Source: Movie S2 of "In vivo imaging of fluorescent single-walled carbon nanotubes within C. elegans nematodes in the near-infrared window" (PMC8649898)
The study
The authors feed DNA-wrapped carbon nanotubes, which fluoresce in the near-infrared, to C. elegans, test whether they harm the worms, and image them inside the animals.

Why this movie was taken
It is the untreated control for a viability test of worms given a high nanotube dose (300 mg/L, filmed separately). Wild-type N2 worms were shaken for 24 h at 20 °C in 0.1 M NaCl with OP50 bacteria as food and no nanotubes, washed twice, and mounted with 0.2 mM levamisole on 3% agarose under a sealed coverslip. Worm age is not stated for this test. Single-panel brightfield, 20× objective, no fluorescent marker. The clock in the frames runs from 0 to 1977 s (about 33 min), and the frame interval is not stated. Scale bar 100 µm.

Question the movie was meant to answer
After 24 h in the control solution, do the worms move, and if so, how much and in what way?

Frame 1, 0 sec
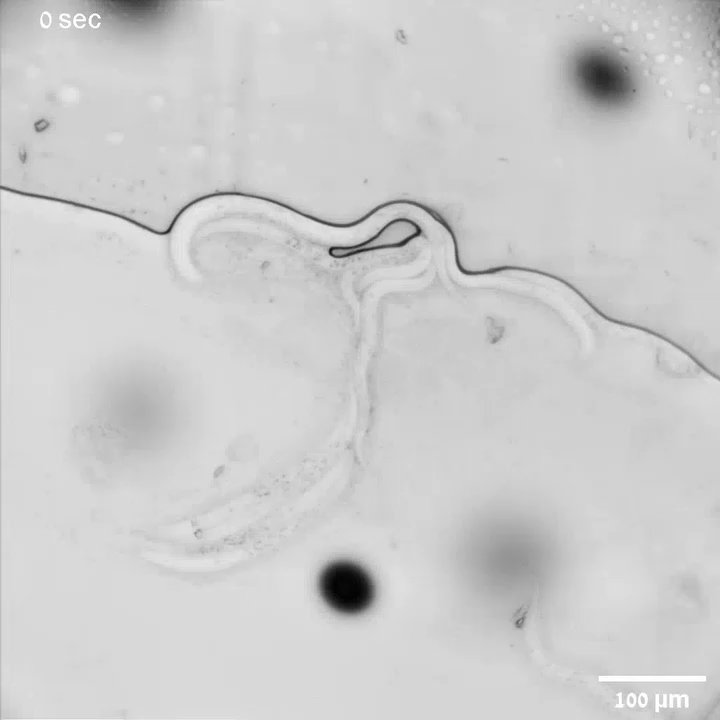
The system is *C. elegans* neuromuscular locomotion. Ventral cord cholinergic motor neurons excite body-wall muscle on one side while GABAergic neurons relax the other, so bends travel along a body kept stiff by internal pressure and cuticle. Levamisole acts on this circuit directly: it opens muscle acetylcholine receptors, causing sustained contraction and, at sufficient dose, paralysis. The movie therefore asks how much movement untreated worms retain after 24 h in saline with food, despite the drug. Movement would show that they are alive; stillness alone would not show that they are dead.

At clock 0, slender, winding forms about 20 µm across lie in or beside a thin liquid film, probably young larvae, since adults are several times wider. Some of these pale bands may instead be furrows left in the agarose, because no pharynx or gut can be made out clearly. The sharp dark line is probably the liquid–air edge, wrapped by capillarity around the uppermost forms, with a trapped air pocket beside them. That surface tension could hold a worm down or move it passively. The curves fit a bent, undulating body, but a single frame cannot show whether any muscle is active.

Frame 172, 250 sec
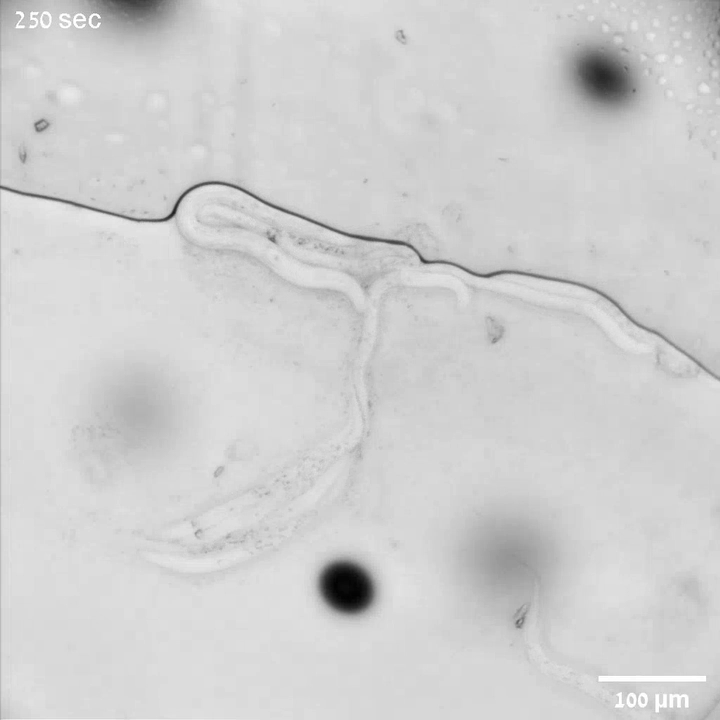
At least two worms at the liquid edge are alive and can still coordinate muscle contraction despite levamisole. The worm at one end of the group swings its tip outward by 39 s, curls back by about 83 s, then slides alongside its own body, advancing roughly 175 µm by 250 s. Its hairpin stays nearly in place as the tip advances, so the body seems to thread through the bend, as in slow crawling, though head and tail are not resolved. Farther along the edge, another tip repeatedly swings into the film and back. Between them, a narrower end reaches into the film by about 128 s, folds into an S and withdraws by 219 s. Debris in the open film stays fixed, and one grain shifts only once the crawling tip reaches it, so body-wall muscle rather than drift or capillary drag is moving these bodies.

The drug has probably weakened movement without abolishing it; the thin film may also confine the worms. As the central body loops rearrange, the liquid edge flattens and the air pocket disappears after 206 s, probably passively. The moving bands are therefore bodies, not furrows as I suggested; the static lower bands remain ambiguous.

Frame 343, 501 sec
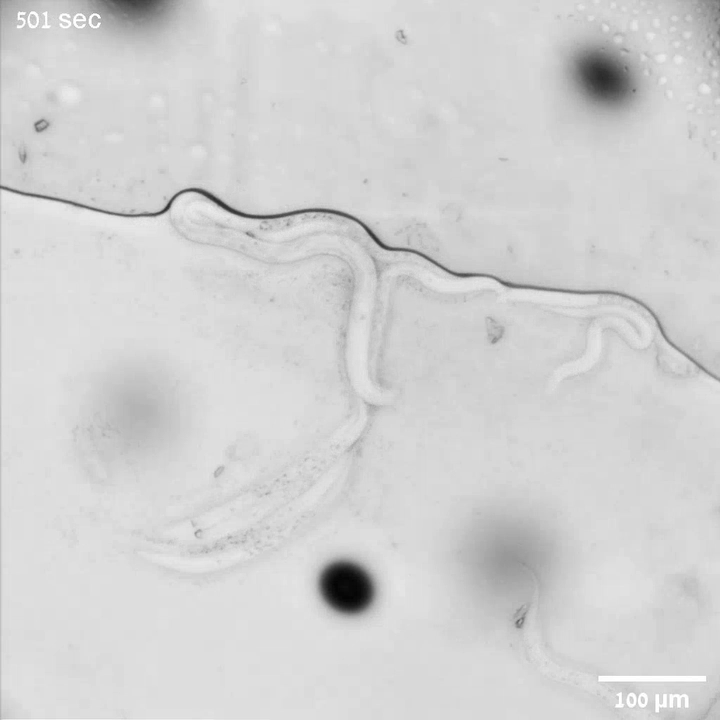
The worms keep producing coordinated body-wall muscle activity more than eight minutes into the recording, so levamisole has not progressively paralysed them. The hairpin worm alternates direction: its free limb lengthens by 294 s, withdraws by 334 s as the inner end pushes out and curls, then advances roughly 130 µm by 501 s and hooks its tip sideways. The inner loop shrinks over that final advance, so the body is threading through the bend. This fits switching between forward and backward crawling, although I cannot tell head from tail. At under 1 µm/s net, it is far slower than free crawling, probably from partial drug contraction plus confinement.

The worm farther along the edge folds back and feeds a curved segment about 100 µm into the film, while a third end between them swings and straightens. Such local, differently timed motions argue against drift. The liquid edge resettles around the bodies, probably passively. The lower bands stay still and remain uninterpretable.

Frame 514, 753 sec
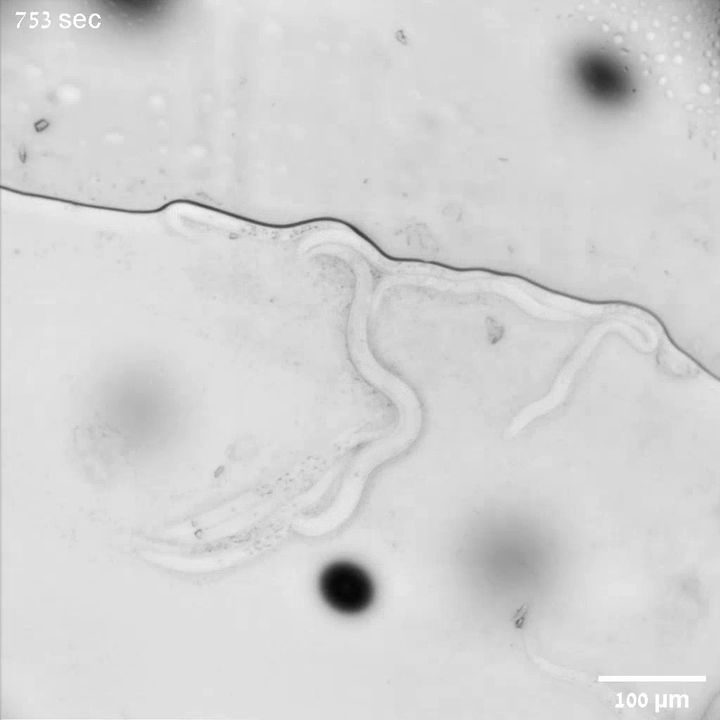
The hairpin worm now crawls out of its fold, clear evidence that motor circuit and muscle still work after more than 12 minutes on the mount. Its leading end ends about 200 µm farther into the film while the trailing end unwinds from the hairpin and follows the same path. A bend formed by about 600 s stays nearly fixed on the substrate as the body slides through it, the signature of a wave passing along the body, with dorsal and ventral muscle contracting alternately. The front pushes on at up to about 2 µm/s until 656 s, when it lies beside the dark object, then withdraws roughly 50 µm by 675 s. It curls and re-extends several times before swinging to the other side and settling along the lower bands after 722 s. Extension, withdrawal and a new heading suggest a searching head; the blunt front and tapered rear also fit forward crawling. The whole body, about 370 µm long, fits a young larva.

The far worm straightens and extends its free limb about 45 µm; the third end swings out, then settles back. The meniscus bulge collapses where the hairpin left. The lower bands do not crawl, and one loses its upper end as the worm crosses it, favouring furrows or film over bodies.

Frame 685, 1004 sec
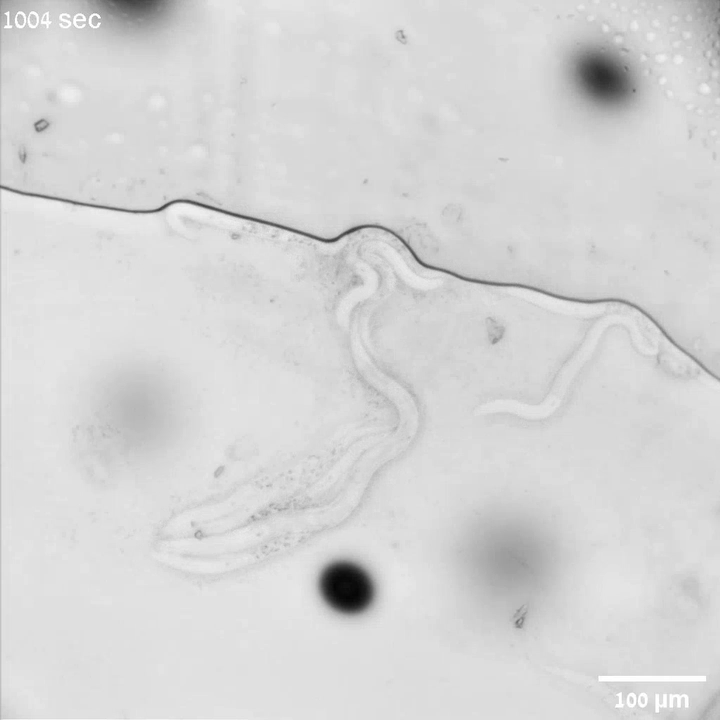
The hairpin worm completes its transfer from the meniscus into the film, so its locomotor circuit still drives coordinated waves after nearly 15 minutes of filming. By about 876 s its front has advanced roughly 120 µm into the lower bands, while a narrow, tapered end leaves the edge last and follows the same curved path. That taper strengthens the case for head-first crawling. At the far end of the bands the front then hooks inward from about 947 s, reaches its tightest curl near 982 s and draws back along its path by 1004 s, so the worm has turned its head and reversed rather than stopped. Elsewhere in the rounded loop, body and track cannot be separated. A track may guide a worm if displaced gel and liquid lower resistance.

A second worm at the edge extends one end, curls it by 837 s, withdraws, then turns into the vacated route, folding into a tight S by 1004 s. This looks like a reversal and turn rather than simple recoil. The far worm bends its free limb sideways and lengthens it modestly. Levamisole therefore leaves these animals slow, but still able to steer.

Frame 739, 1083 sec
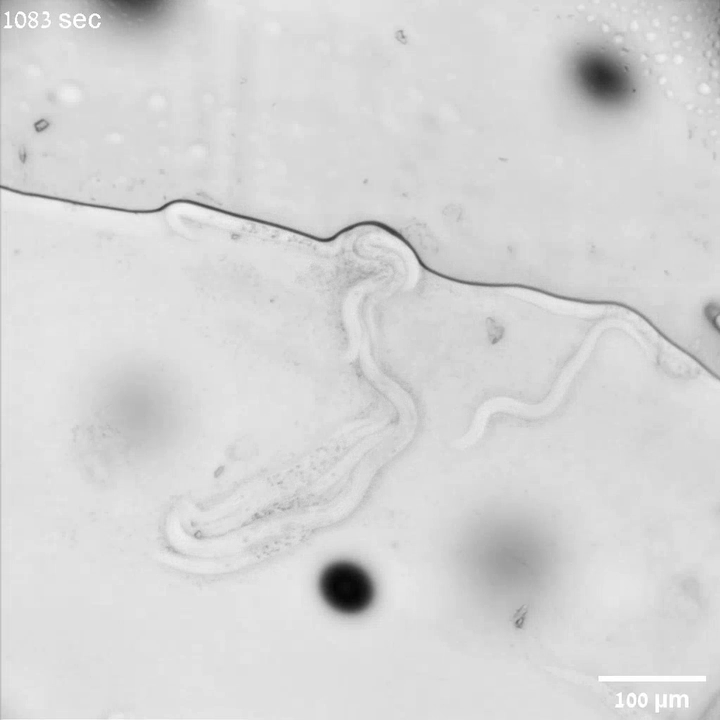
The far worm now crawls into the film, showing that its motor circuit can still sustain a travelling wave after 18 minutes. Its leading end bends sideways by about 1043 s, then lengthens along that new direction, gaining roughly 30 µm. Older bends stay nearly fixed while the hooked end at the liquid edge draws in and narrows. Body is therefore passing through its bends, rather than the limb merely swinging.

The second worm opens its tight S and pushes about 30–40 µm down the vacated route. A short limb beside it withdraws toward the edge and curls, perhaps its own rear, though overlapping bodies make that uncertain. The meniscus steepens around this coil, probably passively.

In the lower loop, a rounded body segment becomes distinct from about 1043 s and turns inside the older outline. It is probably the hairpin worm's front doubling back again. These larvae move below 1 µm/s, consistent with partial levamisole contraction, confinement, or both. Outside the film, a dark-rimmed tip pokes into the field near the far worm at 1079–1083 s, probably another, wetter worm arriving beyond the liquid edge.

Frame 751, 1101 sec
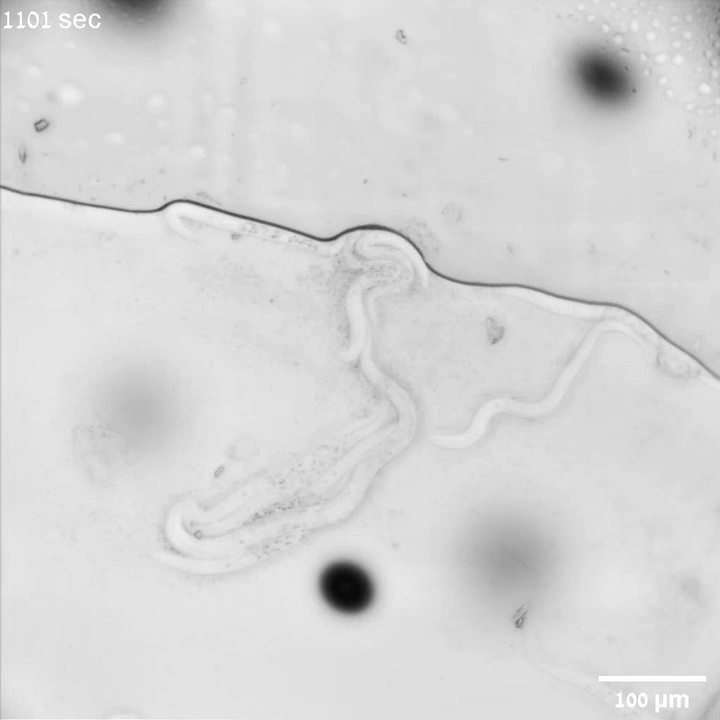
The far worm's motor circuit adds the next half-wave of its crawl. Over 18 s its leading end, probably the head, turns opposite to the bend just behind it and pushes roughly 20 µm into the film, first veering gently, then lengthening along the new heading. Older bends keep nearly the same places, so the body is probably following its head while contraction alternates between dorsal and ventral muscle. The lead advances at about 1 µm/s, a little faster than just before, so levamisole and confinement still permit short faster bouts.

In the edge coil, a limb facing the far worm shifts outward and ends in a narrow taper, while the meniscus over it flattens slightly. The taper may be the second worm's tail, though overlap leaves this uncertain. Its end in the vacated route curls sideways without clear net advance, more like searching than crawling. The hairpin worm's lower loop shows no clear change, and the tip beyond the liquid edge has withdrawn from view by 1088 s.

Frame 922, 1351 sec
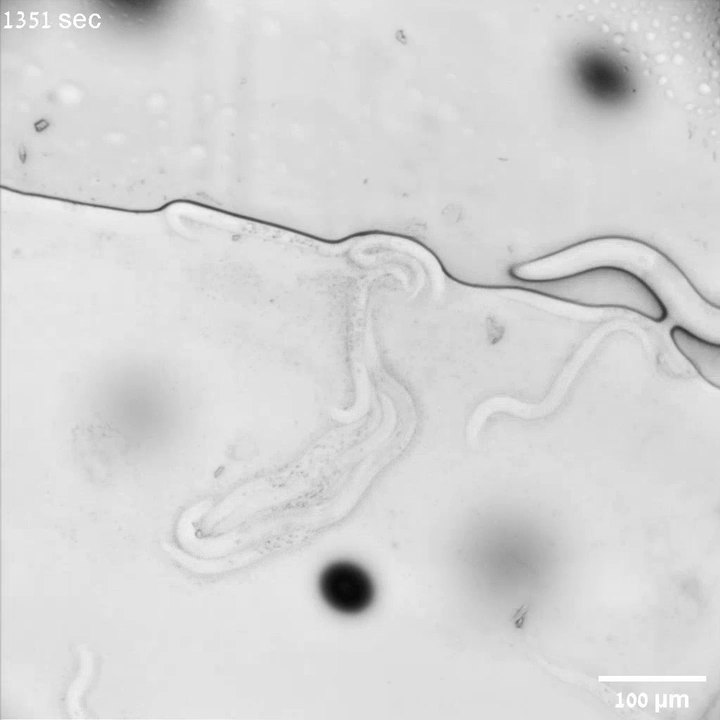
The far worm switches from forward crawling to reversal and back. Its front meets the hairpin worm's route by about 1118–1136 s, then turns and slides along its margin until 1184 s, drawing a narrow, probable tail clear of the edge. From about 1189 s it backs up at roughly 3 µm/s, faster than it had crawled forward, losing some 60 µm by 1228 s and about 110 µm by 1299 s as the rear returns to the edge, both along the existing curves. By 1351 s the front extends again, bent toward a new heading. In free worms, nose touch can trigger reversal through sensory neurons (PMC2729924); here the worm reversed almost a minute after first contact, so touch is possible but a spontaneous reversal is equally so.

The second worm crawls about 100 µm down the vacated route by 1246 s, withdraws partway by 1299 s, and leaves a hooked end there. In the loop, the hairpin worm's front swings out past the far end by about 1228 s, then draws back and turns inward again.

Two new worms arrive. A thinner one enters the lower film from about 1233 s and advances. A wider one, about 30 µm across and probably an older larva, brings over 200 µm of body into view within about 40 s, 5–6 µm/s. Its head first slides through the film above the far worm, then lifts out by 1330 s. Its wet surface draws menisci around it, trapping an air pocket.

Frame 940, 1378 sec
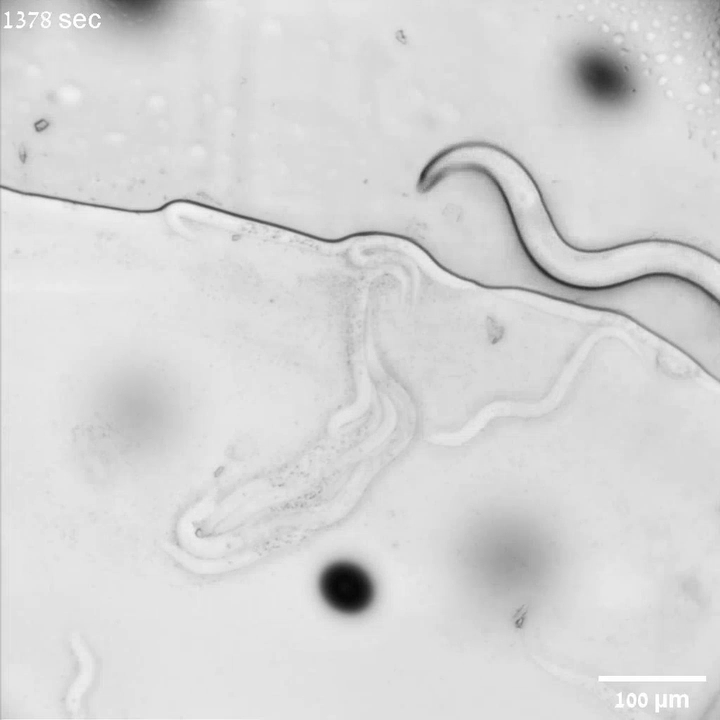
The wide worm's motor circuit is driving clear forward crawling. Its front bends away from the liquid edge, curls back by 1369 s, then bends the opposite way by 1378 s, as dorsal and ventral muscles alternate. A pale internal mark about 130 µm behind the tip, probably the rear of the pharynx, travels roughly 160 µm through bends that stay nearly in place. That gives about 6 µm/s and makes the leading end almost certainly the head. A full bending cycle would take tens of seconds, versus a few seconds in free crawling, so levamisole probably slows the rhythm too. As the body moves, its liquid bridge to the film thins and breaks by 1365 s, opening the air pocket.

The far worm's front unhooks and gains about 25 µm of length toward the hairpin worm's route, near 1 µm/s, while its narrow rear shifts slightly. The hooked end in that route also creeps onward as an arc of the edge coil draws in, fitting one worm, probably the second. The lower newcomer advances slightly; the hairpin worm's loop barely changes.

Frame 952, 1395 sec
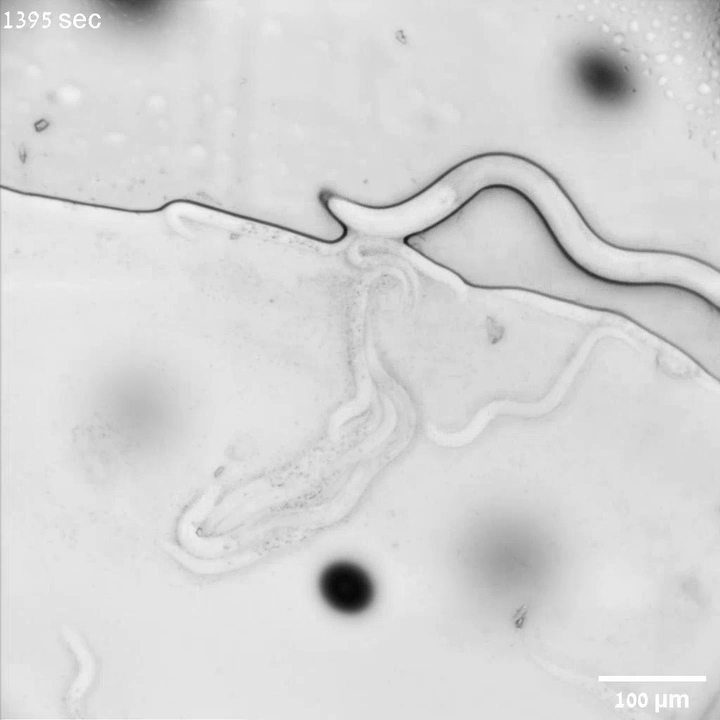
The wide worm's motor circuit carries its forward crawl straight through contact with the film. Its head unbends toward the edge, meets the liquid above the second worm's coil by 1387 s, then bends the other way and lifts clear by 1395 s. The presumed pharyngeal mark travels about 90 µm, roughly 5 µm/s overall but slower around contact. No reversal follows, so touch either was too weak to trigger the avoidance circuit or was overridden. The bends also drift rearward about 20 µm as the body advances, suggesting some slip on the wet agarose. A new liquid bridge forms at the head and encloses an air pocket, a passive effect that may add drag.

A tapered end beside the coil shifts into the film; it began moving before contact, favouring muscle over capillary pull. The far worm hooks its front away from the hairpin worm's route with little net advance, resembling head searching. The lower newcomer extends roughly 10 µm.

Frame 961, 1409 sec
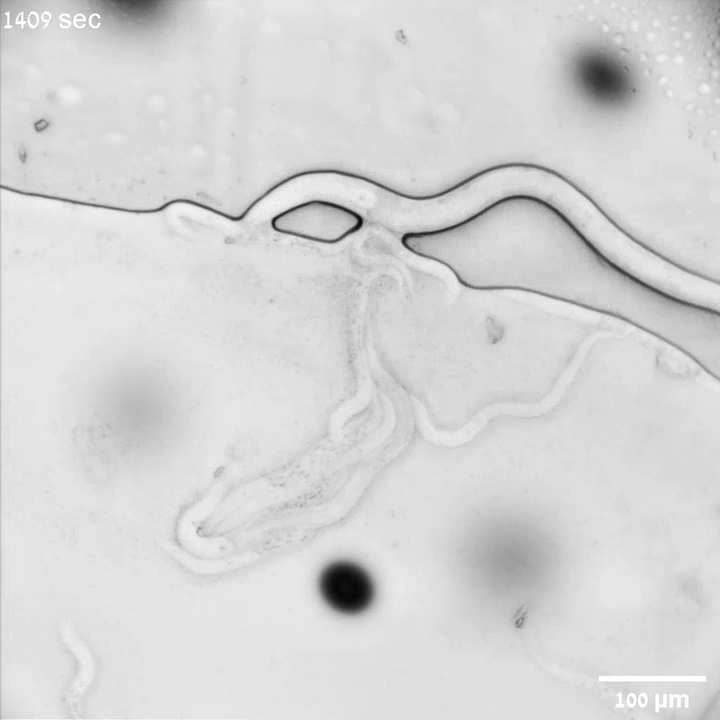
The wide worm's motor circuit adds another half-wave at the head and sends it back along the body. The head first reaches outward, bends toward the liquid edge by 1404 s, and arches down to meet it by 1409 s. The presumed pharyngeal mark travels about 90 µm, averaging 6–7 µm/s and moving fastest after 1400 s. The older crest behind it drifts roughly 20 µm rearward, so some of the wave is still lost to slip. The worm again advances through contact without reversing. Where the head touches the film, capillarity seals a small air pocket beneath the new arch.

The far worm pushes its front about 30 µm along its latest bend to the margin of the hairpin worm's route, while its rear draws forward. That hook, which I likened to searching, was more likely the start of this crawling half-wave. The tapered end by the coil retracts slightly, perhaps pulled by the shifting meniscus. The hairpin worm's loop and the lower newcomer barely change.

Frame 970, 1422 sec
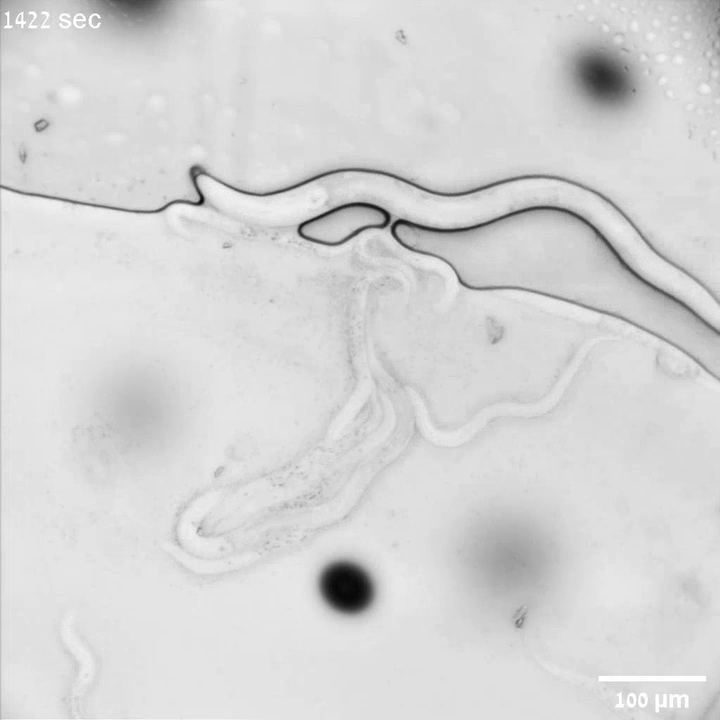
The wide worm's motor circuit launches the next half-wave: its head slides along the liquid edge until about 1417 s, then bends away, and by 1422 s its tip is pulling a small peak of meniscus outward. The body advances less efficiently than before. The presumed pharyngeal mark travels only about 40 µm, roughly 3 µm/s, slowest just after contact and faster as the head swings out. Meanwhile, both body crests drift some 25–35 µm rearward, so much of the wave now slips against the wet gel. Liquid adhesion along the head may add drag, though a brief sensory slowing is also possible. There is still no reversal. As the crests shift, the liquid bridge between the two air pockets narrows, probably passively.

The hooked end in the vacated route, probably the second worm's, uncurls and straightens with little net advance, consistent with relaxation on one side and contraction on the other. The far worm's front extends about 15 µm along the margin of that route. The hairpin worm's loop stays unchanged.

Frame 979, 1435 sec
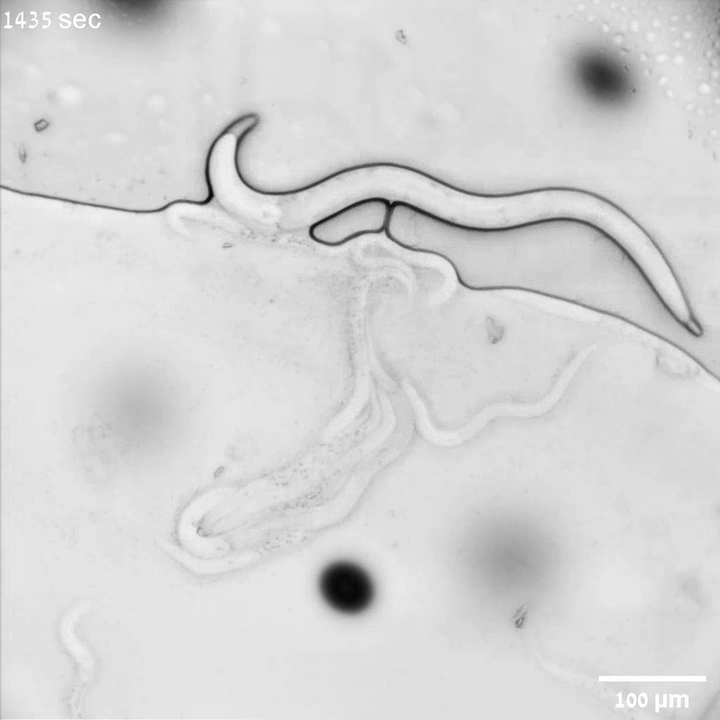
The wide worm's motor circuit deepens the head bend while the body keeps crawling forward. Its head pushes away from the liquid edge until about 1431 s, then its tip sweeps roughly 50 µm toward the tail side by 1435 s. Muscle on the concave side has probably shortened strongly; this could be ordinary steering or the start of a sharper turn. The presumed pharyngeal mark advances about 45 µm at a steady 3–4 µm/s, but crests still drift 20–30 µm rearward, so slip persists.

The tapering tail comes into view and follows, confirming head-first crawling. The worm is about 600 µm long, fitting an L3–L4 larva. The liquid bridge beneath it thins to a narrow film, probably passively.

The tapered end beside the coil hooks inward while the adjacent meniscus barely changes, favouring muscle contraction over the capillary pull I suggested. The far worm's rear clears the edge by roughly 15 µm, with only slight progress at its front. The lower newcomer's front extends and hooks sideways.

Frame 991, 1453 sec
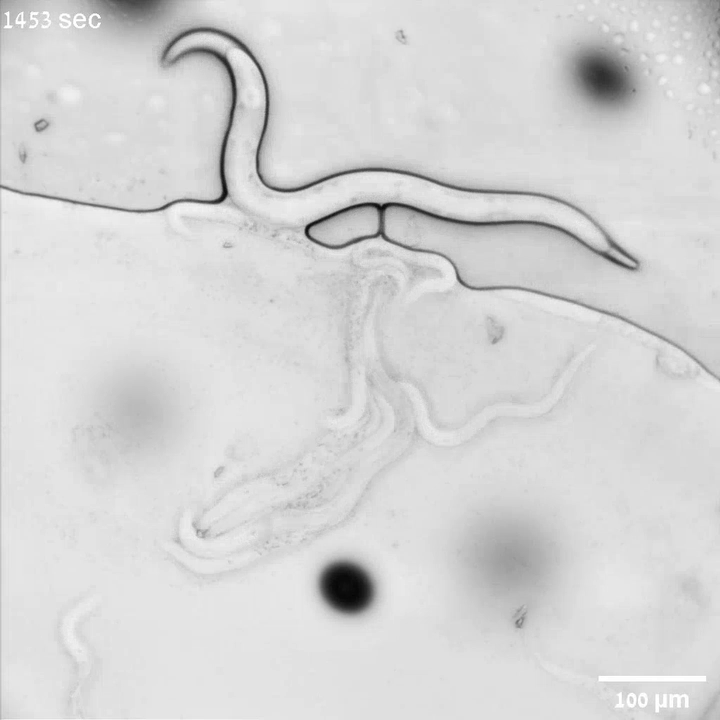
The wide worm's motor circuit swaps the head bend from one side to the other, and the body crawls out along the new heading. Its tip unbends by 1444 s and hooks the opposite way by 1453 s, so the deep bend at 1435 s was a steering half-wave, not the start of a tight turn. The worm now heads away from the liquid edge. The presumed pharyngeal mark, now a round spot as expected for the terminal bulb, travels about 120 µm at 6–7 µm/s, roughly twice the previous pace. The mid-body crest hardly drifts, so slip has largely stopped. With the head off the film, less liquid drag is a likely reason, though stronger motor drive would look similar. The posterior bends flatten as the tail follows.

In the lower loop, the hairpin worm begins to back up: its front, which had curved round the end of the loop, withdraws roughly 50 µm around that bend. The tapered end beside the coil curls further inward, and the end in the vacated route, probably the second worm's, withdraws and hooks sideways. The lower newcomer extends about 15–20 µm. The far worm's front barely moves.

